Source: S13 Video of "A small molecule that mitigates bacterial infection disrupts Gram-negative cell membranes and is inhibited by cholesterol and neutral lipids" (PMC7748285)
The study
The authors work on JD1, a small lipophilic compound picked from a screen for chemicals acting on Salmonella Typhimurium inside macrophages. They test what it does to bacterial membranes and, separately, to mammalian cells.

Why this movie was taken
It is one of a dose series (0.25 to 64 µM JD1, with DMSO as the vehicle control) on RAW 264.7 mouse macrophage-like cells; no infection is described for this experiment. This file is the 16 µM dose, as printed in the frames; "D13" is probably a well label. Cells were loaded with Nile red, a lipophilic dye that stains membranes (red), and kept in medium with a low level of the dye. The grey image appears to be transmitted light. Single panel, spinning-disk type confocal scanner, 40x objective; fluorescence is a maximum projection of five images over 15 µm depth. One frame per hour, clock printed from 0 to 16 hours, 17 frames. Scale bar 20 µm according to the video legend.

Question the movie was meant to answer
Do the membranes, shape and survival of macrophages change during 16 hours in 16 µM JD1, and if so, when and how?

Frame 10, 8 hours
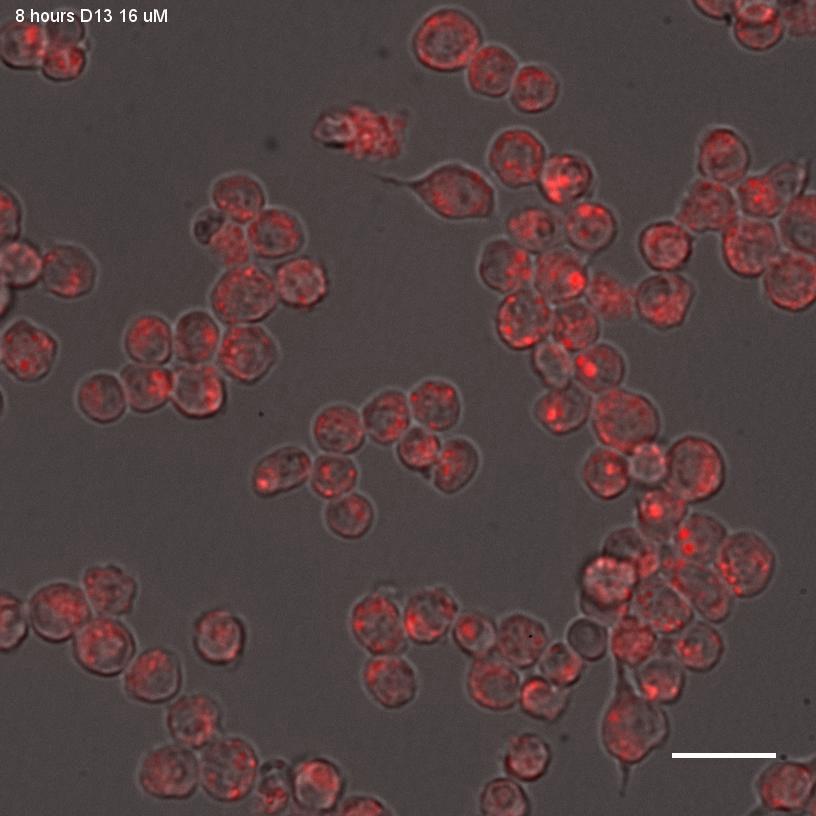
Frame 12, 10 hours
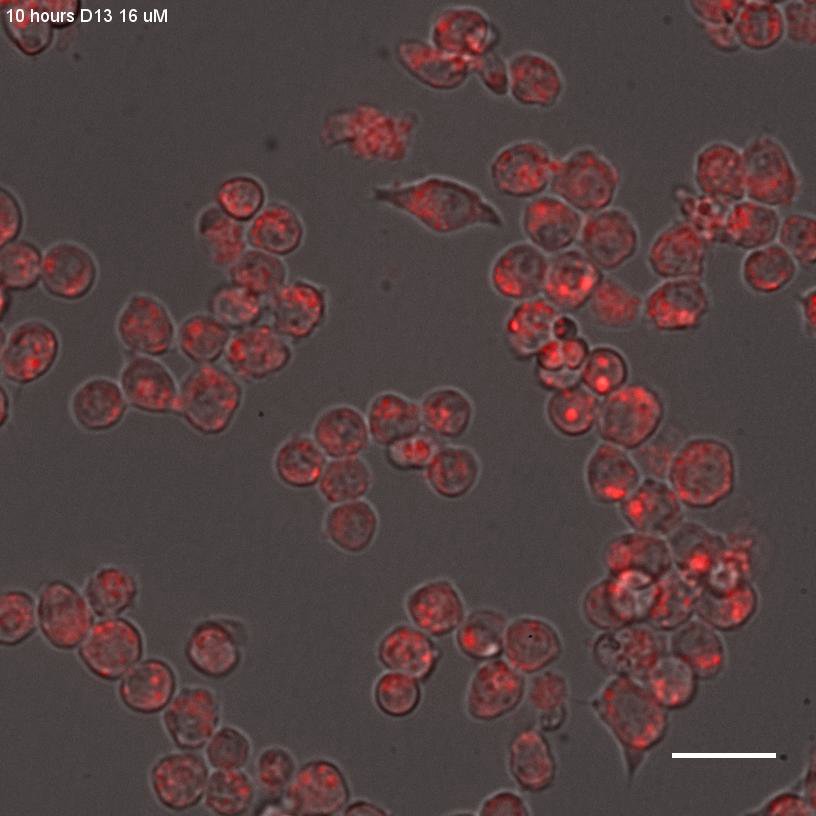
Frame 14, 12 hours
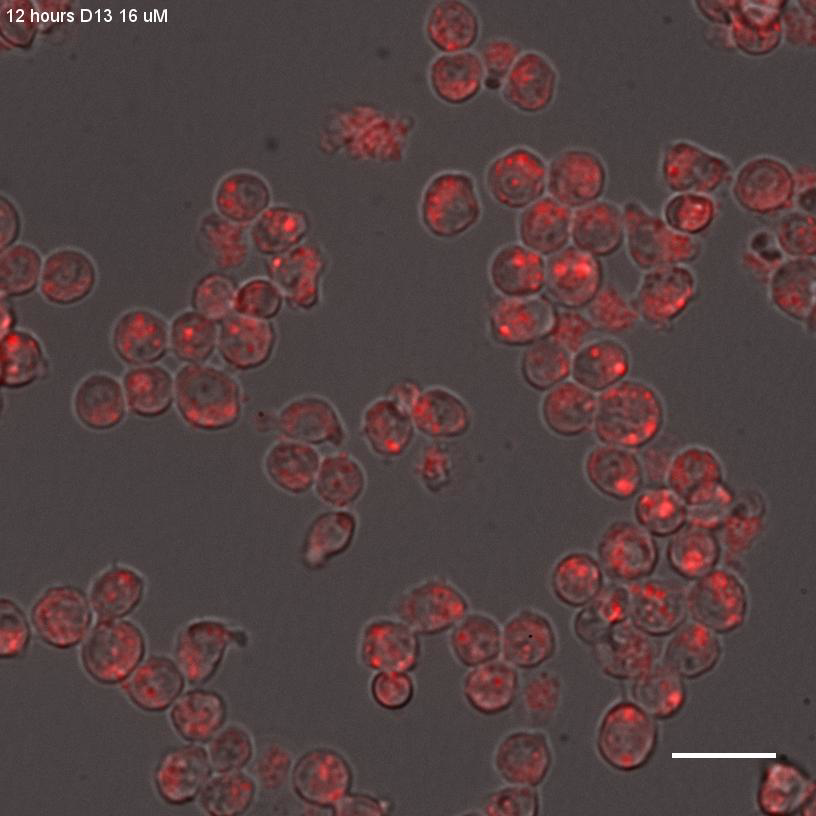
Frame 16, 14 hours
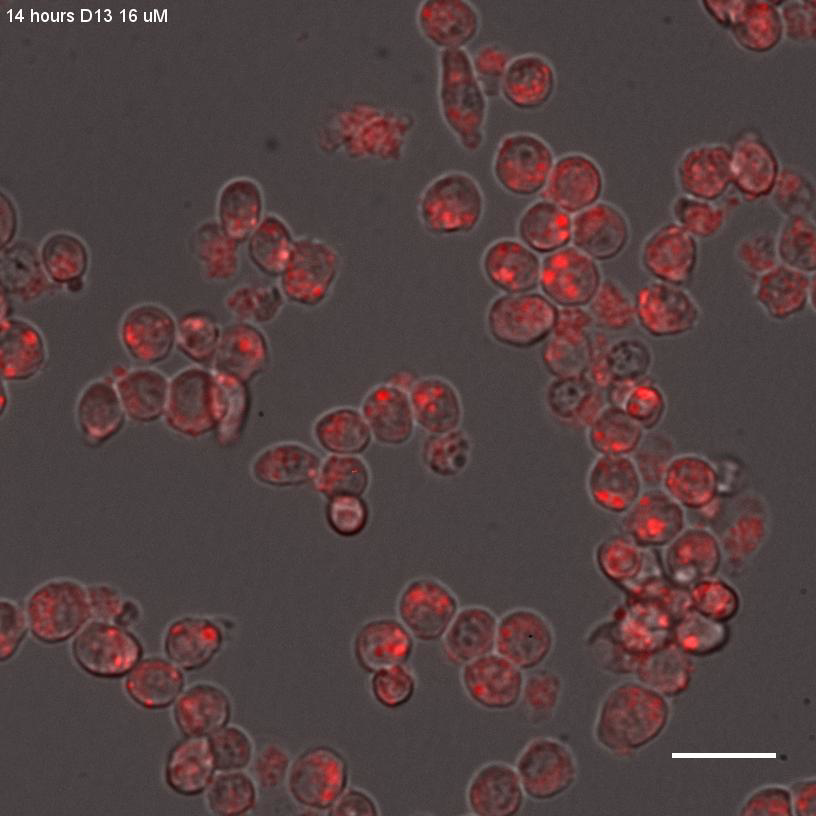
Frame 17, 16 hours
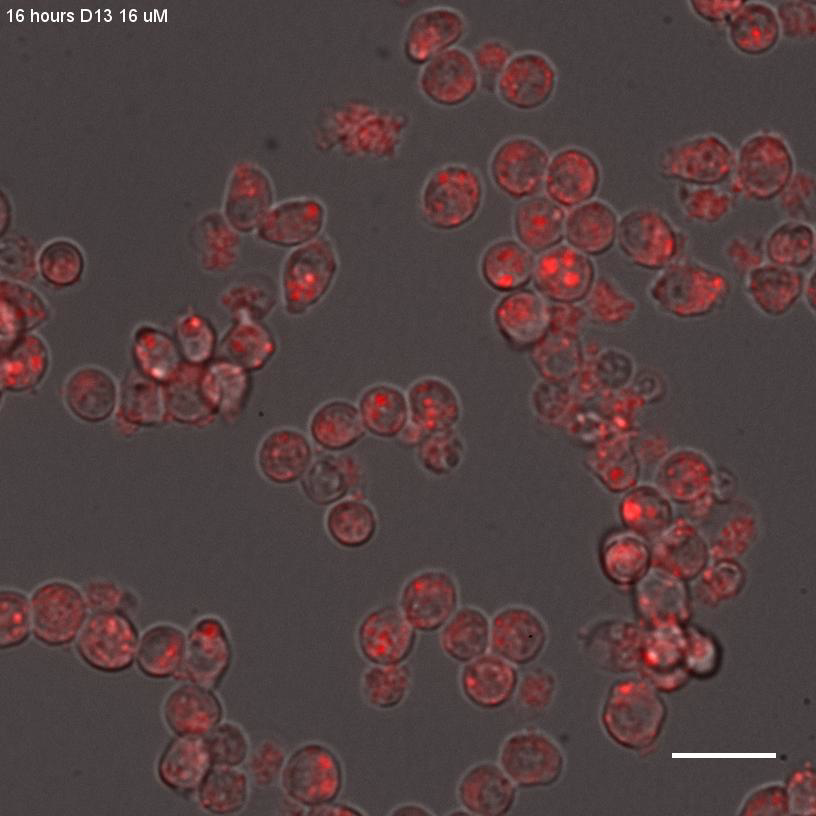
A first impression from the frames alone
One surviving macrophage goes from one dominant Nile red focus to several very large ones while lying against a dead neighbour. Seen: this cell has one main bright focus at frames 10-11, a more spread pattern at frame 12, two large foci by frames 13-14 and three or four by frames 15-17. Each is roughly 2-3 µm by the scale bar. The cell keeps a smooth outline to the end, while members just above it stay mostly diffuse. Known: Nile red stains neutral-lipid droplets, and also phospholipid-loaded lysosomes. Inference: the cell may be turning foamy, either by storing JD1-perturbed lipid or by taking up lipid from the adjacent corpse. The second idea would explain why neighbours at the same dose differ, but other cells have foci without an obvious corpse beside them.

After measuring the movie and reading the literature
Bright lipid-dye spots grow in one drug-treated macrophage
One macrophage in 16 µM JD1 builds up several large Nile red spots beside a dead neighbour, but many other cells do so too, at this dose and at 8 µM, and touching a dead cell goes weakly with more spots at two mid-to-late time points and not at the last two.

What could not be tested comes first: no organelle marker, no labelled corpse, no block of phagocytosis and no vehicle movie exist here, so the cause and the kind of body are open.

Seen: one macrophage in 16 µM JD1 gathers Nile red into a few large bright bodies. Their total area rises from about 1 µm2 at frame 6 to 7.9 at frame 10 and 18.6 at frame 17. The cell stays smooth and has the largest focus area of all cells listed in each of four frames scored. It lies against a dead remnant from frame 8 and touches a second later. The number of bodies fluctuates instead of climbing. The contrast with diffuse neighbours holds only at the end: all three positions above it had bright foci earlier, one before the nearby death.

Does contact with a corpse explain it? The answer is mixed. Cells near corpses had more foci area at frame 14 (p 0.03) and almost so at frame 12 (p 0.055, or 0.11 without the focal cell). At frame 16 there was no difference (10 of 24 against 14 of 33 cells with foci), and at frame 17 the tendency reversed (6 of 23 against 17 of 32). Frames share cells and were scored by hand. The corpse keeps its red signal and is not engulfed, although free dye in the medium weakens that point. Contact is neither needed for foci, since 13 of 47 and 14 of 33 cells away from corpses have them, nor excluded as a contributor.

The best explanation is a general, dose-linked effect of JD1 on lipid-rich structures: area above threshold reaches 21.3 per thousand of cell area at 16 µM, 8.1 at 8 µM and 0.9 at 4 µM, with almost none at 0.25 and 2 µM. Against it, only 6 of 48 cells at 8 µM cross the threshold, with a maximum of 5.1 µm2, each dose is one field, and corpses are also more common at higher dose.

The source paper already reports puncta that accumulate with dose and time and grow, with Fig 7A showing 8 µM beside DMSO. It does not discuss corpses. Lipid gain from dead macrophages (PMC6571464) and at contacts with dead adipocytes (PMC4878183) is known, as are drug-induced lipid bodies in RAW cells.

Two neighbouring positions lost their foci between frames 11 and 12; whether these were the same cells is not established. Overall: a clear example of a reported effect, with an unproven corpse link.

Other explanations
1. Lipid gained from corpses (on top of the drug effect), about 18%. FOR: the focal cell touches one, then two corpses; its area jumps at frames 9-10; contact cells carry more focus area at frame 14 (median 1.33 vs 0.07 µm2, 24 vs 44 cells, p 0.03) and at frame 12 nearly so (8 of 19 vs 13 of 47 cells, p 0.055; rank correlation with distance -0.35, p 0.004; contact test p 0.11 without the focal cell). AGAINST: no difference at frame 16 (10 of 24 vs 14 of 33, p 0.98) and the reverse tendency at frame 17 (6 of 23 vs 17 of 32, p 0.08). Split by area the sign is inconsistent: right-hand column frame 12, 7 of 13 vs 6 of 14; rest 1 of 6 vs 7 of 33; frame 16, 5 of 13 vs 6 of 10 and 5 of 11 vs 8 of 23. No engulfment seen; the corpse persists. The fading could mean contact matters only early, or that later corpses are more numerous; neither is tested. Lists are hand-placed (12 and 16 from the grey image, 14 and 17 from the composite), and the four frames share cells, so they are not independent.
2. Regrouping of existing stained membrane, about 6%. FOR: count and place change hourly. AGAINST: whole-cell red rises 1.7-fold.
3. Rounding, overlap or focus, about 6%. FOR: several cells look bright and raised at frames 10-15. AGAINST: foci remain at frames 16-17 with the focal cell in the plane of the sheet.

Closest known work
PMC7748285 (opened): same experiment; puncta grow with dose and time. No single-cell or corpse analysis.
PMC6571464 (opened), nearest to the interpretation: bone marrow-derived macrophages accumulate neutral lipid by eating dead macrophages, with more cell-to-cell variability. Differs: no JD1; transfer by engulfment.
PMC4878183 (opened): macrophages, RAW264.7 included, make extracellular digestive compartments at contacts with dead adipocytes and become foamy, so gain without whole engulfment is known; dead cell is an adipocyte.
PMC7664898 (opened): Nile red and LipidTOX in RAW264.7 and other macrophages after amiodarone or chloroquine; drug-induced phospholipidosis, end point.
PMC4714490 (opened): 20 µM YC-1 for 24 h raises lipid droplets in RAW 264.7.
PMC8510524 (opened): JD1 gives Nile red puncta in S. aureus; bacteria.
Left as new: only the untested link between corpse contact and foci under JD1.

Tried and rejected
Corpse contact as a consistent predictor: positive at frames 12 and 14, none at 16, opposite tendency at 17. Dye loss from the corpse: none seen. Crowding as predictor: rank correlation 0.20 (p 0.10) and 0.11 (p 0.44). Global focus or brightness drift: not supported. Steady rise in focus number: rejected. Loss of foci in two neighbours: enlarged, but identity across the hour not secured.

